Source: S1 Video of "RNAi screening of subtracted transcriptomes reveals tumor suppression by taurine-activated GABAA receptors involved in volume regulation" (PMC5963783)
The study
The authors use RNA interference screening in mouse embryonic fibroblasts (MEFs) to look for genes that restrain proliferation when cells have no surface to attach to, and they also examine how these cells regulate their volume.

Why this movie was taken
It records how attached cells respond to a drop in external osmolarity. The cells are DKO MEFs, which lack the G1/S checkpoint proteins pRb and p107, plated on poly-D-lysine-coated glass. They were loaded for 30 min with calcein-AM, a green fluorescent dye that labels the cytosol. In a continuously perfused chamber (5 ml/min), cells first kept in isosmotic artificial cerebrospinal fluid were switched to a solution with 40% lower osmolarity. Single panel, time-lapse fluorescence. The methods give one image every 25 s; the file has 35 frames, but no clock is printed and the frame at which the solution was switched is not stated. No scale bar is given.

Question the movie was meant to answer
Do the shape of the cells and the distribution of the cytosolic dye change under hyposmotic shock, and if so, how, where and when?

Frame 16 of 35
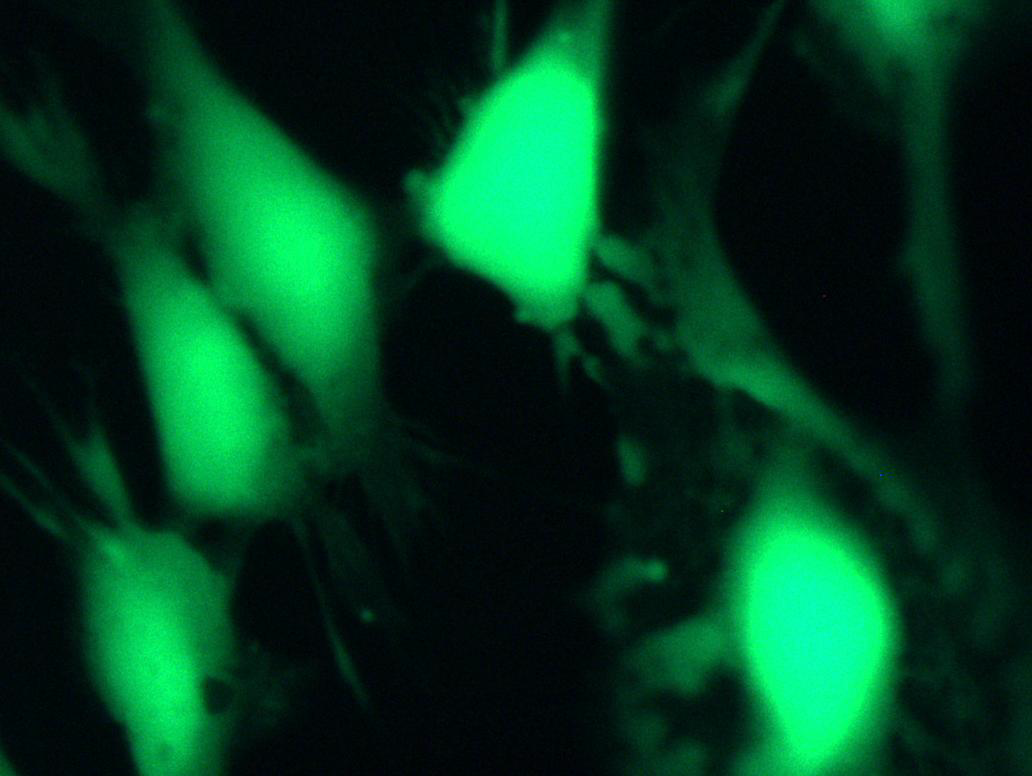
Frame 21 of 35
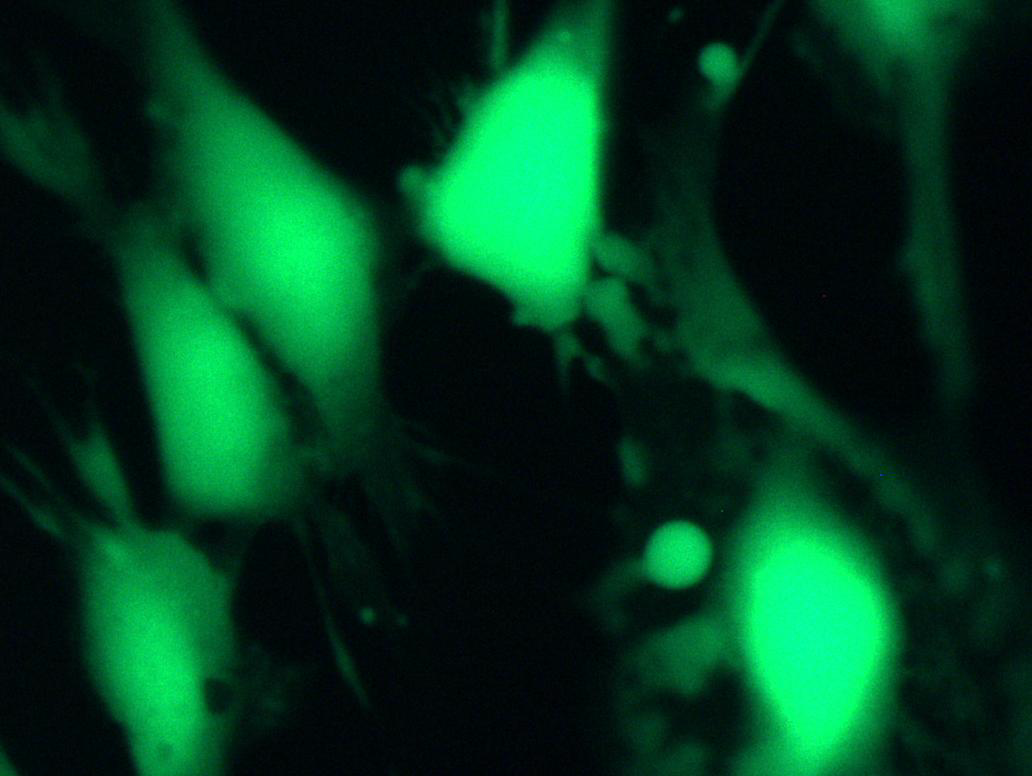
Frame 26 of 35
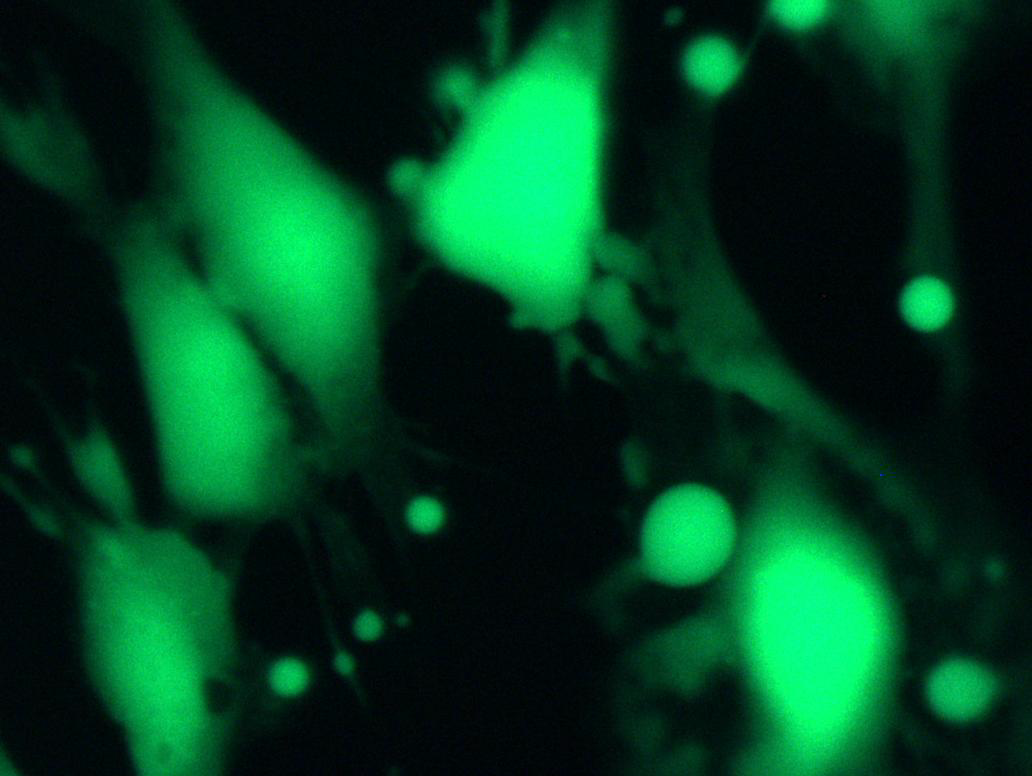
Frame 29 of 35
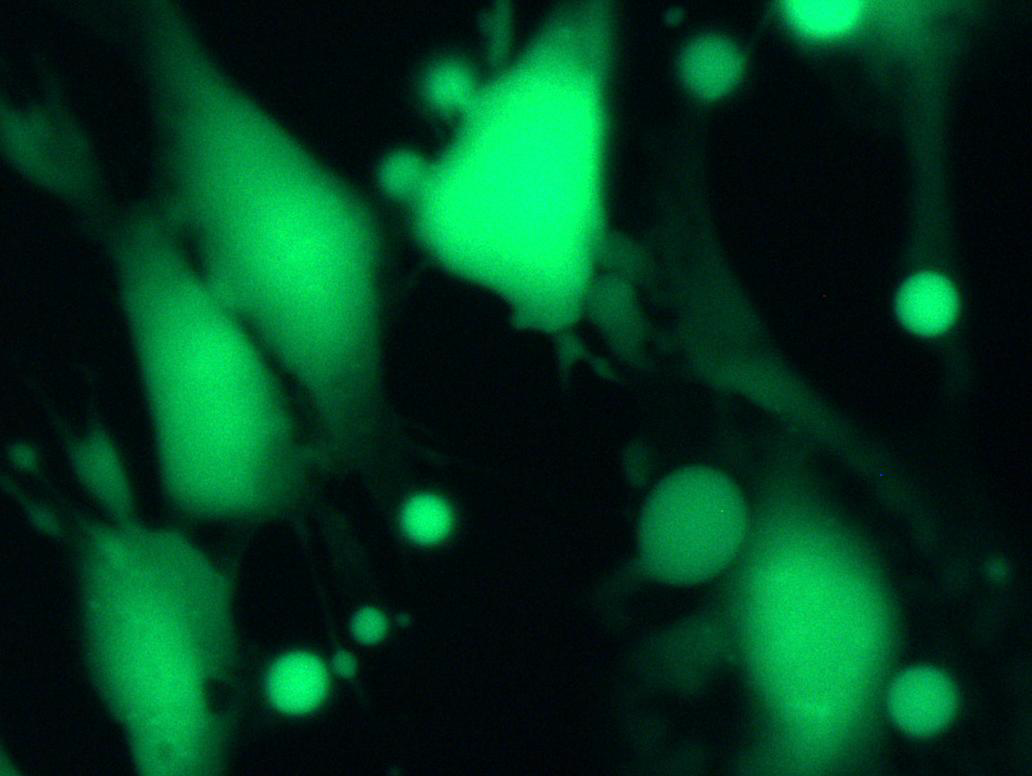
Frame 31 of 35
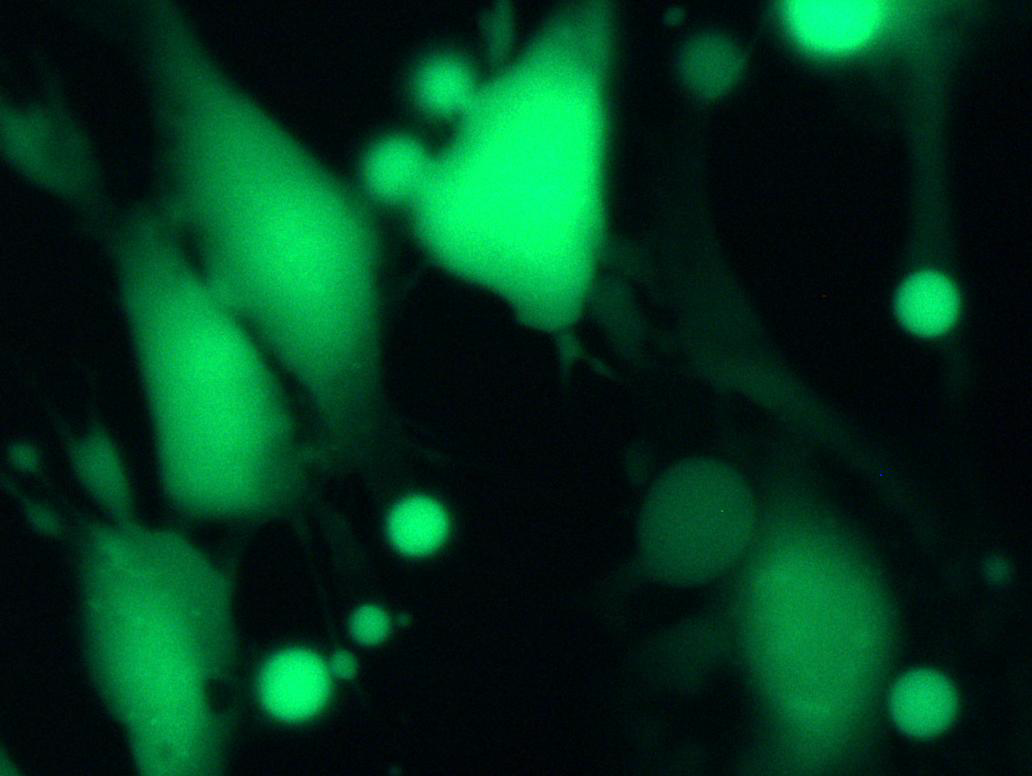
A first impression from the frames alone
The order in which cells first bleb appears to predict the order in which they lose dye. Seen: the lower-right cell buds a bleb at about frame 16 and the thin cell rounds one up over frames 18-21. Both start losing calcein around frames 28-29. The brightest upper cell's left-hand knobs enlarge around frames 22-24 and it empties at frame 33. The upper-right cell blebs around frames 23-24 and is dark at frame 35. Each cell therefore fails roughly 7-12 frames after its first bleb (about 3-5 min at the nominal 25 s), and the rank order is kept. Inference: bleb onset may mark the moment a cell uses up its spare membrane or cortex attachment, after which membrane failure follows a roughly similar time course. That would make the cell-to-cell spread mainly a spread in onset. Only four cells are available, bleb ownership is partly assumed, and the last interval may be abnormal.

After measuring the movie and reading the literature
Bleb order not shown to predict dye loss
In one movie four labelled structures, perhaps only three separate cells, lost their dye 11 to 12 frames after first ballooning out a bleb, but that is too few to show prediction, and in two sister movies carrying other treatments the interval was not constant.

Not tested, because the data do not allow it: which cell owns each bleb, when the solution changed, and whether a second hyposmotic field repeats the result. No cause or mechanism is tested either.

Swollen cells often push out round blebs and may later leak. The first reader proposed that the order of blebbing forecasts the order of leaking. In S1 the timings he chose stand up: blebs start at frames 16, 17, 22-23 and 23-24, and abrupt dye loss at 28, 28, 33 and 34-35. The lags are 11-12 frames, much less variable than either time (SD 0.5 against 3.6-3.9). The loss is not bleaching: neighbours stay bright and the background is flat until frame 35.

Four of seven scored units show this order. But the lower-right and thin cells empty together on almost the same curve and overlap, so the count may be three. Chance alone gives this agreement with p 0.083 for four or 0.167 for three. The three left-hand somas also bleb, from 22-25, and keep 59-78% of dye at frame 34 against 20% for the bright upper cell. On an 11-12 frame lag they are only just due, so they neither confirm nor refute. Frame 35 cannot settle it: background, emptied and intact cells dim together and a bleb jumps in size.

Sister movies give a partial test, since their labelled treatments differ. In S2, lags to half dye in five cells with assigned blebs run from about 11 frames to -4, one cell dimming before its only nearby bleb. In S3 three blebbing cells have lags of 18, 8 and 11, and a fourth dims without a visible bleb. Against my reading, the S3 order at half dye is weakly as the reader predicts. The controls S4 and S7 show no collapse in sampled frames.

The paper passages read report protrusions, not leakage. Fig 4B, labelled taurine at 45 min, shows this very field with the pale cell, while Fig 4A, cited to S1, shows another. The treatment and clock of S1 are thus doubtful. Hypotonic blebbing with calcein leakage is published in CHO cells (PMC7750460); only a per-cell lag would be new.

Conclusion: a real sequence in three or four cells of one field, not an established predictor. Many fields with a membrane label and a recorded switch would decide it.

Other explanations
(a) A real, fairly fixed lag from bleb onset to lysis, about 15%. For: 4 of 4 failing units, lag SD 0.5. Against: p 0.08-0.17, probable double count, S2 lag spread including one reversed cell, S3 lags 8-18. Left cells do not decide it.
(b) Position or order of solution arrival sets both times, about 10%. For: right-hand structures fail, left ones do not. Against: LR and UR, both on the right, differ by about 7 frames. Flow direction unknown; not testable.
(c) Bleaching, focus or lamp change alone, about 2% for S1 frames 28-34. Against: neighbours and blebs stay bright, background constant. It does affect frame 35, and may add to the slow S3 decline.
(d) Light damage as a contributor, about 3%, not excluded. S7 bright pixels stay at 88% over 66 frames and S4 shows no collapse in 8 sampled frames to 121, but dye load and receptor block differ.
(e) Dilution or transfer of dye into blebs explains the slow decline (LR to .72, UB to about .8), not the steep phase: LR's bleb empties too (blue 13.5->1.8 times base, frames 28-34).

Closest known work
PMC7750460 (opened in passages): CHO cells in hypotonic media bleb within the first minute and calcein leaks, earlier and faster in more dilute media; ruptures are modelled as tension pores. Same: hypotonic blebbing and calcein loss. Differs: cell type; blebs retract within about 5 min at moderate dilution; no per-cell bleb-to-leak rank in the passages read. What is left as new is only the per-cell order or lag, which is not established here. Seen as search abstracts only, not opened: PMC2788708 (caveolae as membrane reserve in swelling myocytes), PMC6294780 (single-cell events before rupture in pyroptosis), PMC3758302 (swelling and blebbing as distinct processes in neurons). Six searches (30-32, 36-38) returned no title or opening that tests bleb order as a predictor of dye loss.

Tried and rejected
Checked bleaching, lamp steps, saturation (used blue), background, repeated frames and the last-frame discontinuity. The step detector was unreliable on gradual S3 loss and fired on UR's slow decline; the 80% crossing fires on slow dilution in S1 (LR at 23), so 50% crossings and full curves are given. My first version treated the left cells as counterexamples and stressed S3's synchronous 80% crossings; both were too strong: the left cells are barely past their due time, and at 50% the S3 order weakly favours the reader. Contaminated bleb regions (Lb1 in a check, C7/C1 ownership, S2 top-right edge) are not relied on alone.

